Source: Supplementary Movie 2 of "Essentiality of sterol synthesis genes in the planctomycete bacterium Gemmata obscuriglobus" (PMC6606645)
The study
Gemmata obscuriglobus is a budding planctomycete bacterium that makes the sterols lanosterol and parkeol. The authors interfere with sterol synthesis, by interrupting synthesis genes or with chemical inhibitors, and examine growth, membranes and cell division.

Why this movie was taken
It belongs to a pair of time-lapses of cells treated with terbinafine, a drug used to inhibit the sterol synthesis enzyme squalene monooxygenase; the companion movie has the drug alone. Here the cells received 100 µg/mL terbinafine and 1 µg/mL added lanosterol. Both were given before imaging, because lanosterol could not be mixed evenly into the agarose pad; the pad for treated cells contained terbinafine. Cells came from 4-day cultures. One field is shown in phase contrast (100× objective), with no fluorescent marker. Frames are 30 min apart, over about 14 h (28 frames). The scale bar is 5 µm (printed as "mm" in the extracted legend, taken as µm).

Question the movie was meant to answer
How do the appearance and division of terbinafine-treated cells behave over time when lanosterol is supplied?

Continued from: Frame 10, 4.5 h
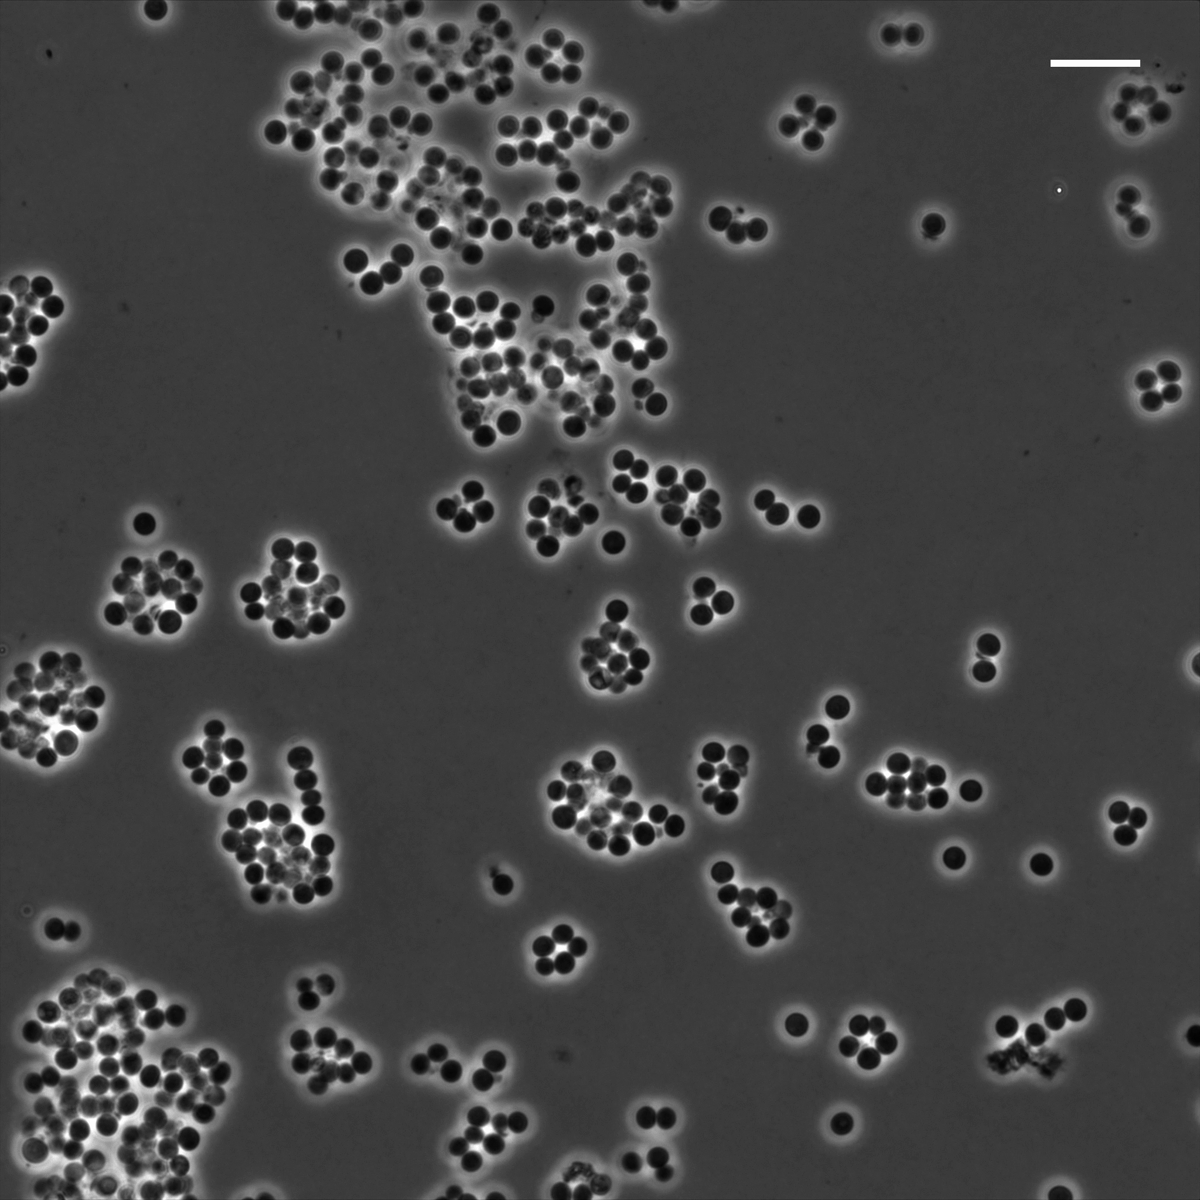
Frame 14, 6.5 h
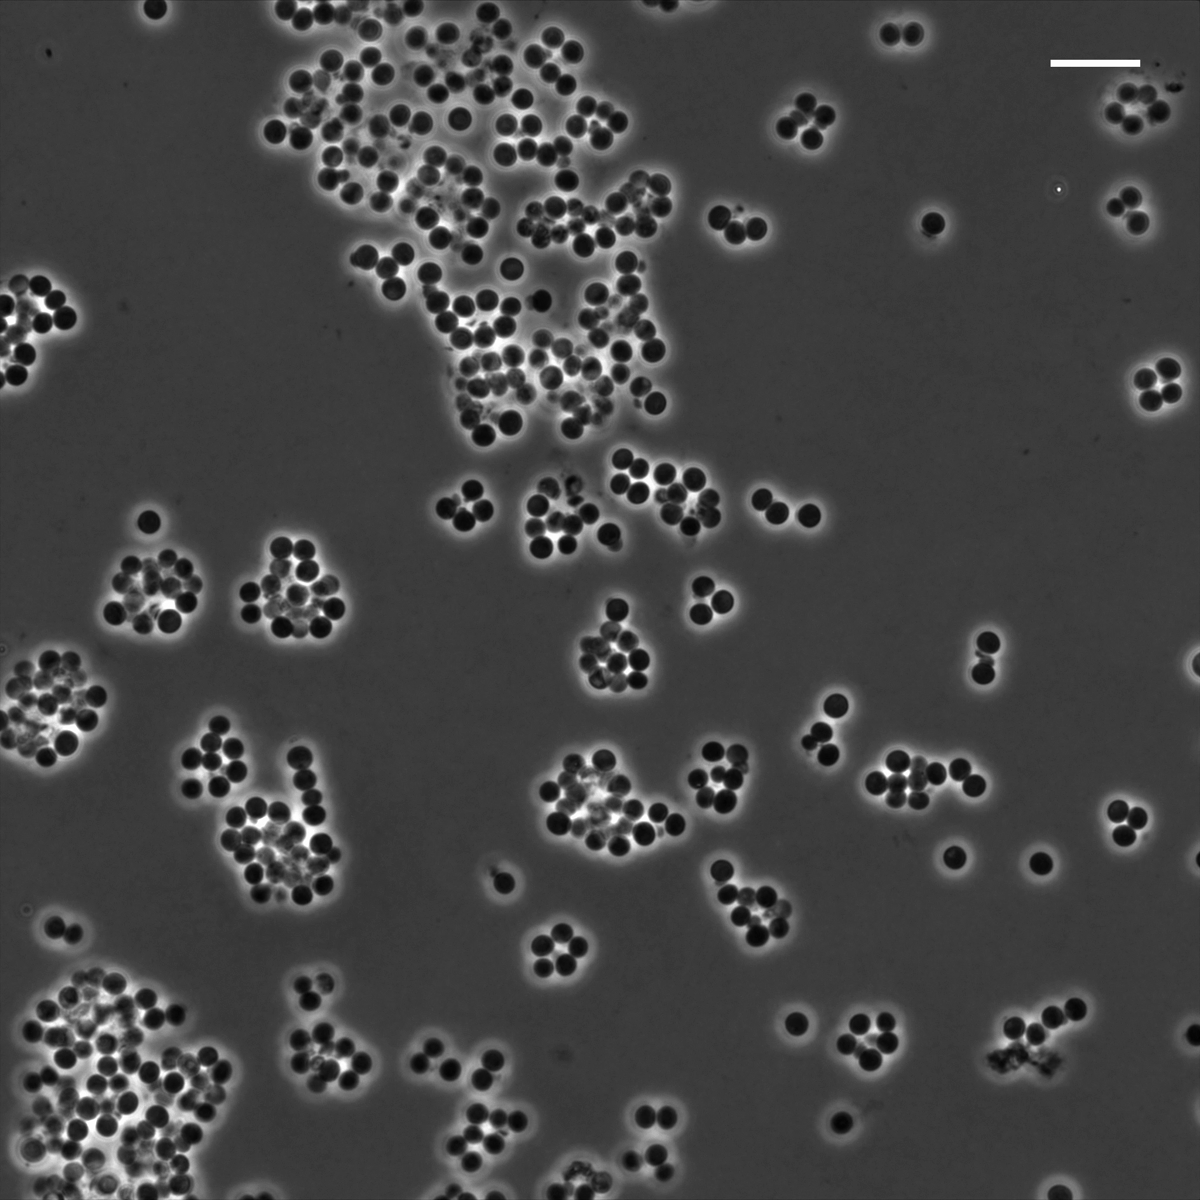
More cells enter budding while an earlier bud slows near mature size. New protrusions appear on well-separated cells: one in the upright isolated pair at the right by 6.0–6.5 h, two inside the lower-right ring, and one on the outer cell of the short chain beside the central clusters at 6.5 h. On the rosette that lost a member early on, a sphere about two-thirds of its mother's width comes into view at 5.0 h and is larger by 6.5 h. Its sudden appearance suggests it was first hidden beneath the mother, but its later growth is real. The small sphere between the upper-right pair moves to one side and looks dark and dense.

The bud on the lone cell above the lower-left colony barely widens now, staying near 0.85 µm. That fits the known cycle, in which a bud spends about 4 h at near-mother size before separating (PMC2656463).

The isolated cell beneath the damaged rosette behaves differently: it turns slightly mottled, then shows a pale, ill-defined protrusion at 6.5 h, which could be a failed bud, a bleb or attached debris. Elsewhere one cell leaves an upper cluster and sits alone in the gap, so new singles are not necessarily daughters. No fresh rupture is clear.

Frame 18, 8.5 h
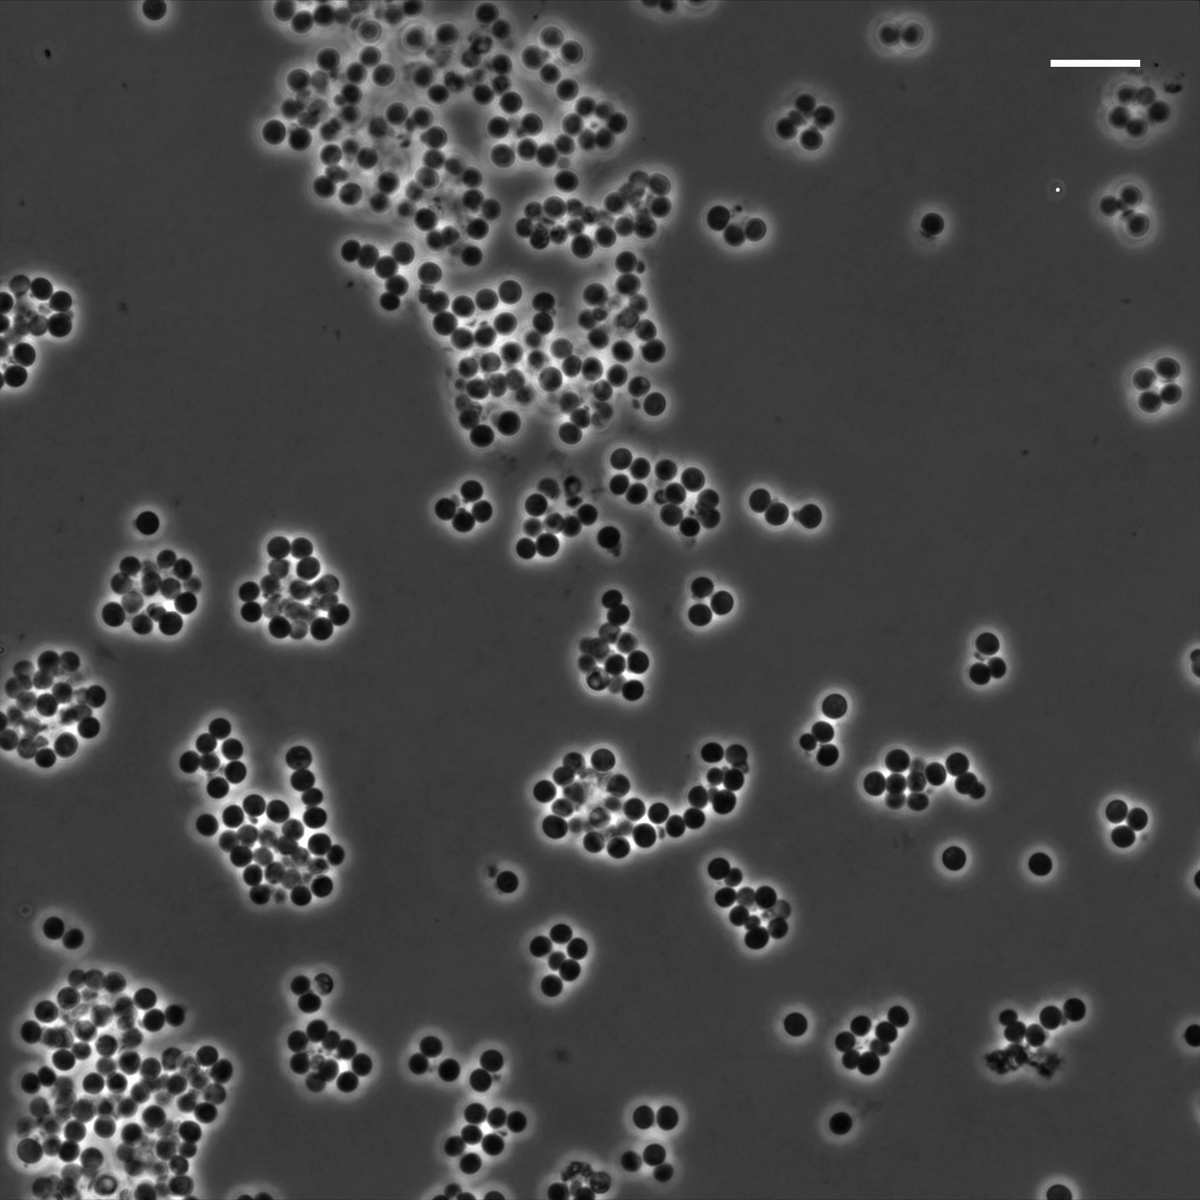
Budding runs through its fast phase at several sites, so lanosterol-supplied cells are still building envelope and cytoplasm. At the tip of the small rosette below the centre, a round cell gains a knob by 7.0 h that becomes a dense sphere nearly the mother's size by 8.5 h. The lower cell of the isolated upright pair does the same, its pale knob at 6.5 h becoming a dense near-full-sized daughter by 8.5 h. The outer cell of the short chain enlarges its earlier knob similarly, and another cell in that chain starts a bud near 7.5 h. Rotation could reveal a hidden bud, but it would not readily explain repeated growth at separate sites.

Much of the enlargement therefore takes only about 2 h. In other work the whole cycle takes about 12 h, with a long pause at full size before separation (PMC2656463), so these near-full-sized buds may still share a connection with their mothers; none has clearly separated.

The isolated cell beneath the damaged rosette now trails ragged material, favouring blebbing or debris over a bud. In the lower-left trio, the grey cell keeps its dark rim while its interior becomes more strongly mottled, as if losing contents or accumulating pale material. Elsewhere rosettes uncurl and neighbouring groups join, so contacts remain flexible.

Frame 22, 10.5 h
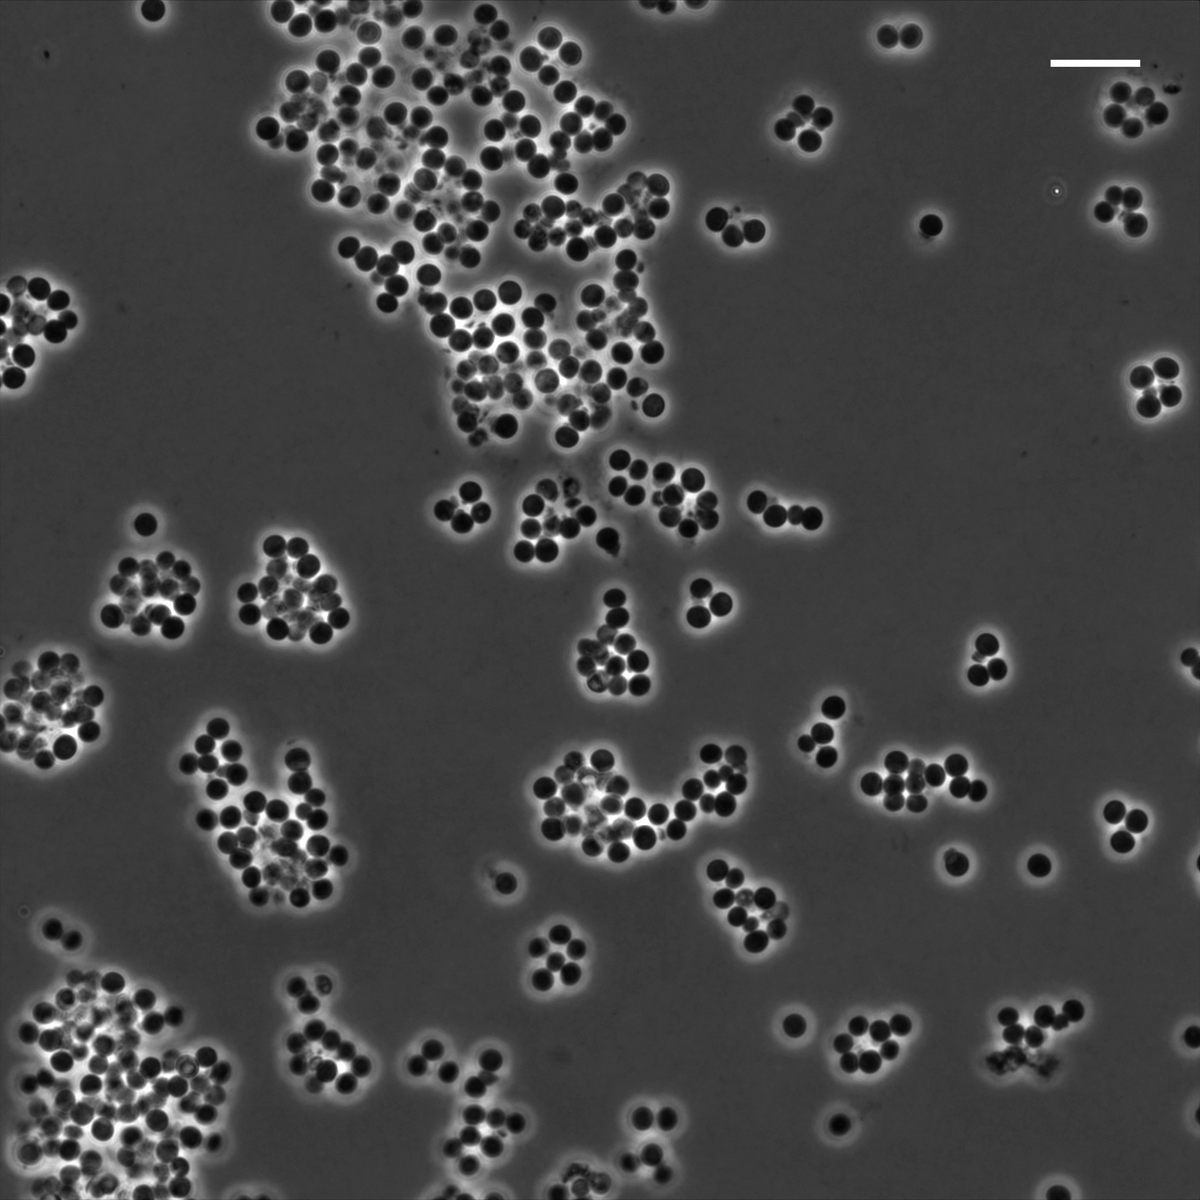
Budding continues while another cell dies, so the population is both growing and losing members. In the isolated three-cell group to the right of the small rosettes, the cell standing apart carries a pointed knob at 8.5 h that becomes a small sphere by 9.5 h and a substantial bud by 10.5 h, filling the gap to the next cell. This progressive enlargement at one site fits new envelope and cytoplasm entering the daughter better than rotation does. The chain that results looks like cells docking, yet its middle member was made in place. A bud on the outer cell of the right-hand rosette also approaches mother size. At the tip of the husk-bearing rosette, mother and near-full-sized daughter still touch, so separation is unproven. Beside the right-hand rosette, a single cell with a pale patch now shows a small sphere emerging from behind it, so that patch was probably an overlapping bud.

At the lower edge of the central cluster, a dense cell collapses into a mottled remnant between 8.5 and 9.0 h, while its neighbour stays dark. This repeats the earlier pattern of abrupt, cell-specific rupture. Treatment with terbinafine plus lanosterol is thus compatible with sustained budding but not universal survival.

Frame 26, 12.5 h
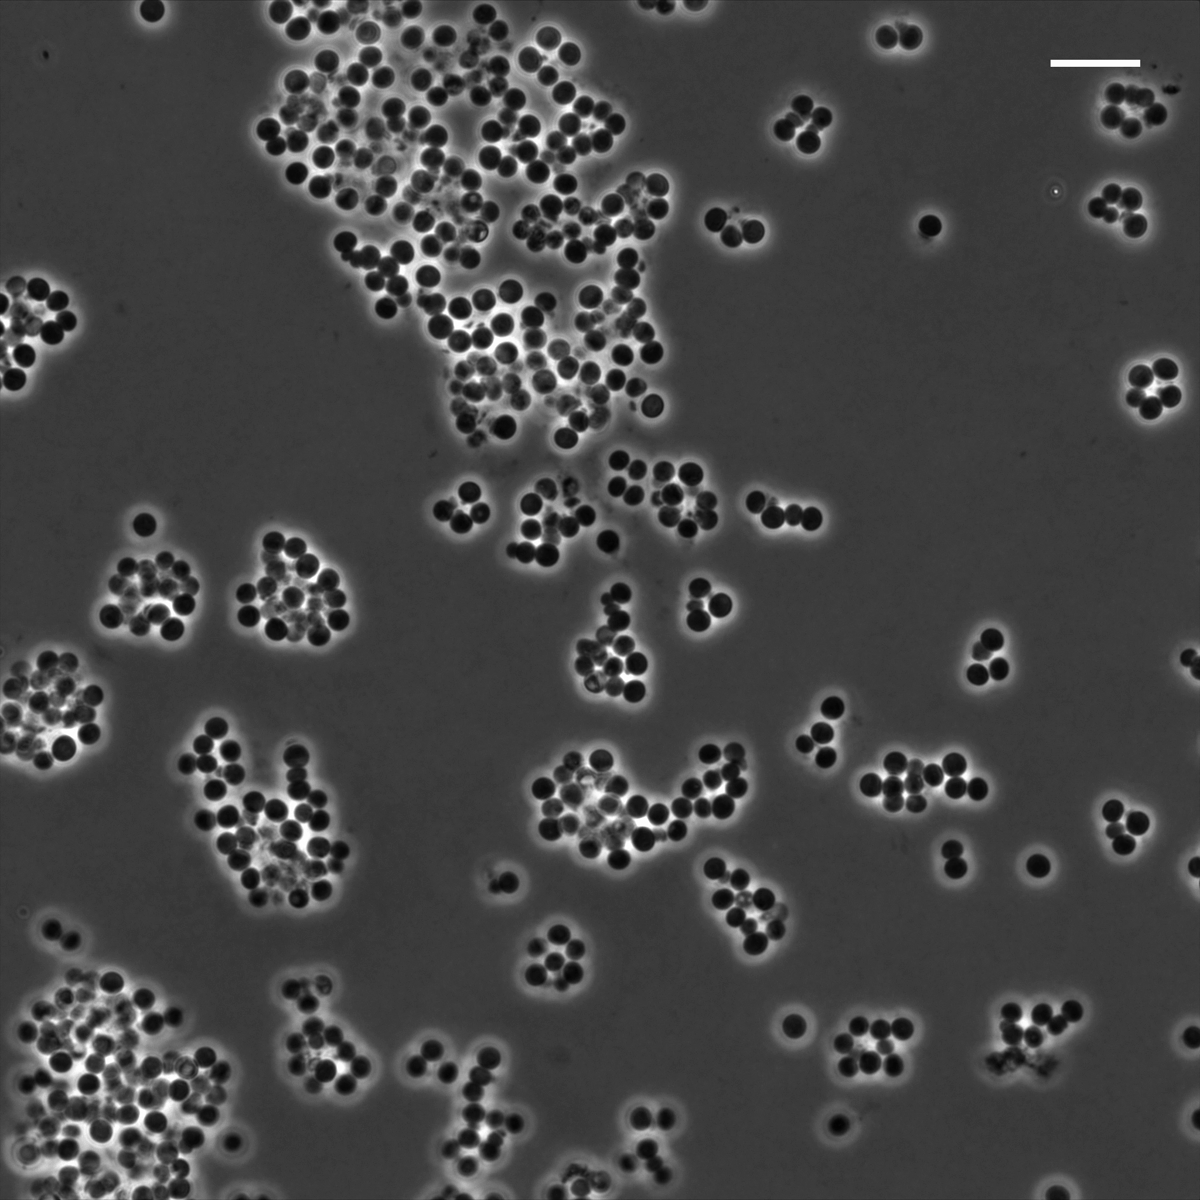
A second round of budding begins before earlier partners have moved apart. At the tip of the lower husk-bearing rosette, mother and daughter still touch when small lobes appear by 12.0 h, and by 12.5 h each partner carries one on the same side of their junction. The daughter itself first showed at about 6.5–7.0 h, so she buds roughly five hours after appearing. *Gemmata* is known to form buds between a mother and a mature daughter still in close contact (PMC2656463). A knob likewise grows on the lower edge of the husk-bearing rosette near the central clusters, and small knobs form within the chain beside those clusters.

First buds start too. A lone dark cell with attached debris, below the centre, gains a knob at 11.5 h that is about 0.6 µm wide by 12.5 h. In the three-cell group above the right-hand rosette a pale attachment enlarges but stays paler than its mother. The single cell beside that rosette becomes a clear touching pair by 11.5 h as its overlapping bud rolls into view.

In the upper cluster, one dense cell becomes a dark rim around pale patches between 11.0 and 11.5 h while keeping its outline, from lost contents or internal pale material. A neighbour develops a round pale spot, which may be an inclusion or an overlapping bud. The isolated cell beneath the damaged rosette loses its ragged tail and looks intact.

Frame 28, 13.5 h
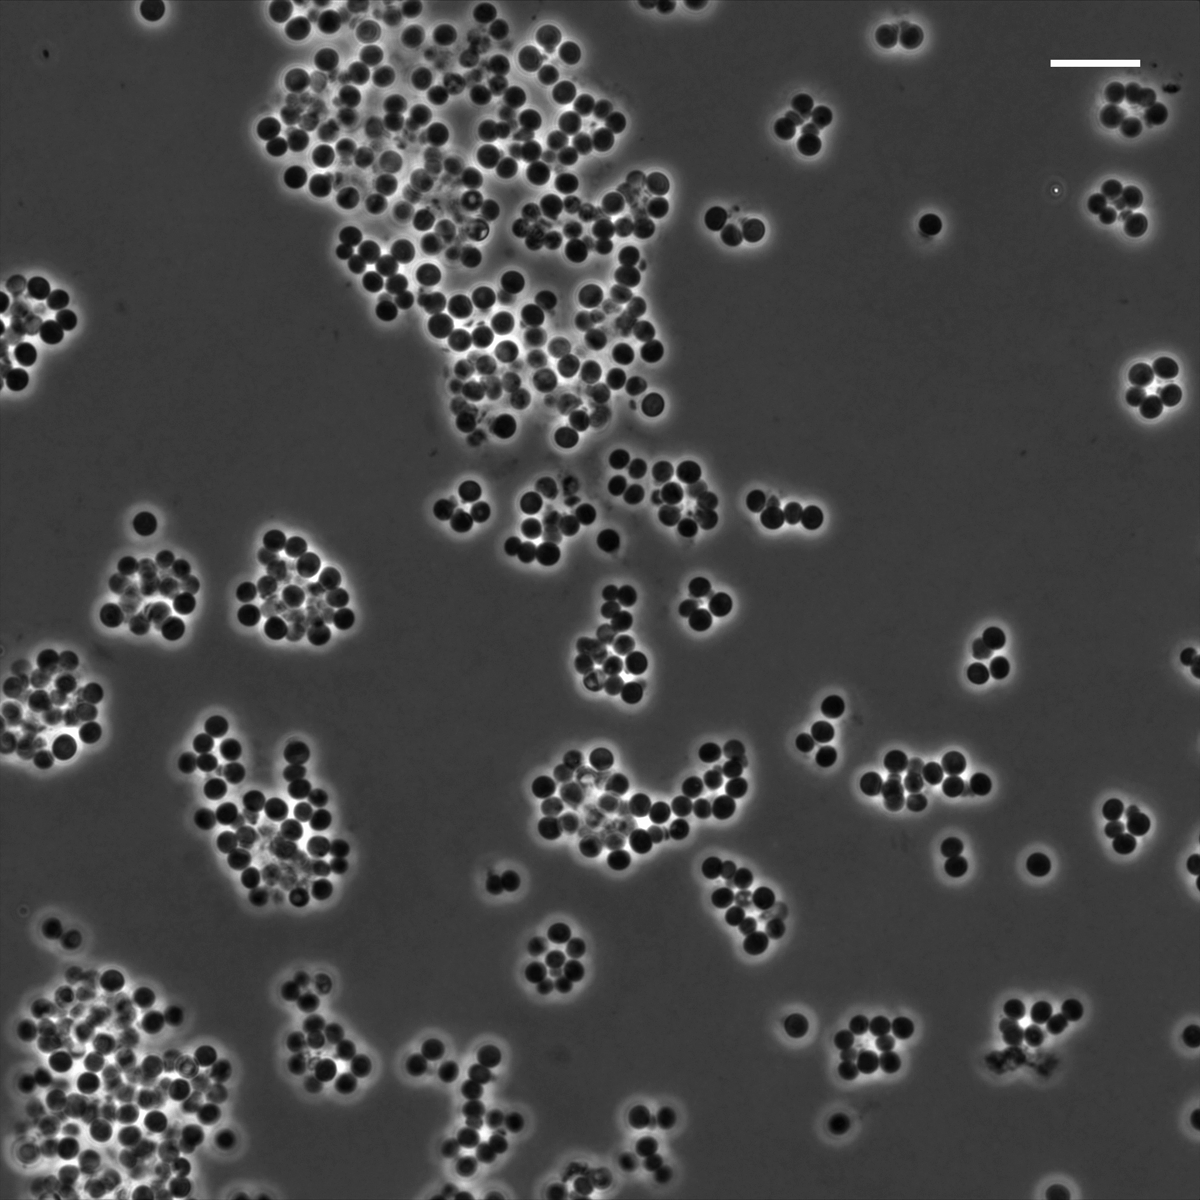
Budding carries through to the end of the recording. At the tip of the lower husk-bearing rosette, both lobes become dense spheres, so mother and daughter have each produced a bud while close together and two cells have become four. The lone dark cell below the centre gives the cleanest growth: its bud widens from about 0.63 to 0.94 µm within this hour and nearly matches the 1.0 µm mother, with no neighbour that could have moved in. The knob on the lower edge of the husk-bearing rosette near the central clusters rounds into a small sphere, and the five-cell ring near the lower centre gains two small spheres along its lower edge. At the far right, a new small sphere appears between two members of a four-cell group, probably a bud, although rotation could have exposed it.

Beside the central clusters, a row of cells folds outward and makes the small knobs within it easier to see, so that change mixes repositioning with growth.

No new lysis is clear, and existing damaged cells persist; the round pale spot in one upper-cluster cell becomes brighter. Over 13.5 h, many cells thus remain dense and build buds despite terbinafine. With the drug alone, many cells fill with phase-bright bodies by this time, so their scarcity here fits lanosterol bypassing the block. Clean daughter release remains unproven.

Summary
*Gemmata obscuriglobus* multiplies by budding: a mother cell grows a small daughter at one site until it approaches her own size. Terbinafine should block squalene oxidation, and supplied lanosterol enters the pathway below that block. At 0 h most cells were dense and round, about 1.1 µm across. Budding was under way from the start: one isolated bud widened from 0.78 to 0.97 µm in 2.5 h beside a mother of steady size, and a solitary cell began a bud at 2.0 h. Further buds started throughout, often reaching near mother size within 2 to 4 h, and second rounds began by 12.5 h. Isolated groups give the clearest gain. An upper-right pair at 0 h is three spheres at 4.5 h, four at 10.5 h and at least five at 13.5 h. Another isolated pair reaches four, a five-cell ring about eight, and a four-cell ring about nine. Cell-sized dark bodies counted across the field rise from about 355 to 436. Death continued alongside, with one lysis by 1.0 h and a collapse between 8.5 and 9.0 h, while a few cells became mottled or pale inside. Most cells kept dense cytoplasm to the end.

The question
The movie answers the descriptive question fairly clearly and the causal one only partly. With lanosterol supplied, most terbinafine-treated cells stay round and phase-dark, and many bud, some more than once. Isolated groups gain near-full-sized cells with no obvious newcomers, so division probably does complete, although phase contrast cannot show when cytoplasm or envelope separates. The drug-alone companion looks different: compact bright spots rise from about 43 to 153 in its field, many inside cells, while the same count here stays near 65 and is mostly gaps between cells. Cells without such bodies still bud in the drug-alone movie. The contrast fits lanosterol bypassing the block, but these are two single fields. Untreated and lanosterol-only controls, replicate counts, and sterol measurements showing that the block held and lanosterol was taken up are still needed.

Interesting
1. At least five solitary cells, including the one beside the upper-left rosettes, form no distinct bud from 0 to 13.5 h while small groups multiply. Two in good focus still widen by roughly a tenth, and a third solitary cell widened before it finally budded at 11.5 h. They may therefore be newborn daughters growing toward a budding size, not dormant cells, although the sample is small and an effect of the drug is not excluded. Lineage tracking of size at bud start, with and without drug, would test this.

2. New cells mostly stay touching, and in one pair both mother and daughter start buds before moving apart. Budding between partners still in contact is known in this species (PMC2656463). Rosettes may therefore be partly clonal, held by adhesion or incomplete separation. My confidence is moderate, since cells also dock and detach. Mixing two fluorescent strains, and photobleaching cytoplasmic GFP across contacts, would separate these.

3. Damage takes two forms. Two cells collapse within 30 min into lasting remnants, while a few others keep their outline and become pale or spotted inside. The pale spots could be rare inclusions that lanosterol did not prevent, early leakage, or overlapping buds, one of which produced just such a patch. Uneven lanosterol uptake is a possible cause of both forms, as is culture age. Imaging a neutral-lipid dye with a permeability dye, across lanosterol doses and culture ages, would distinguish them.

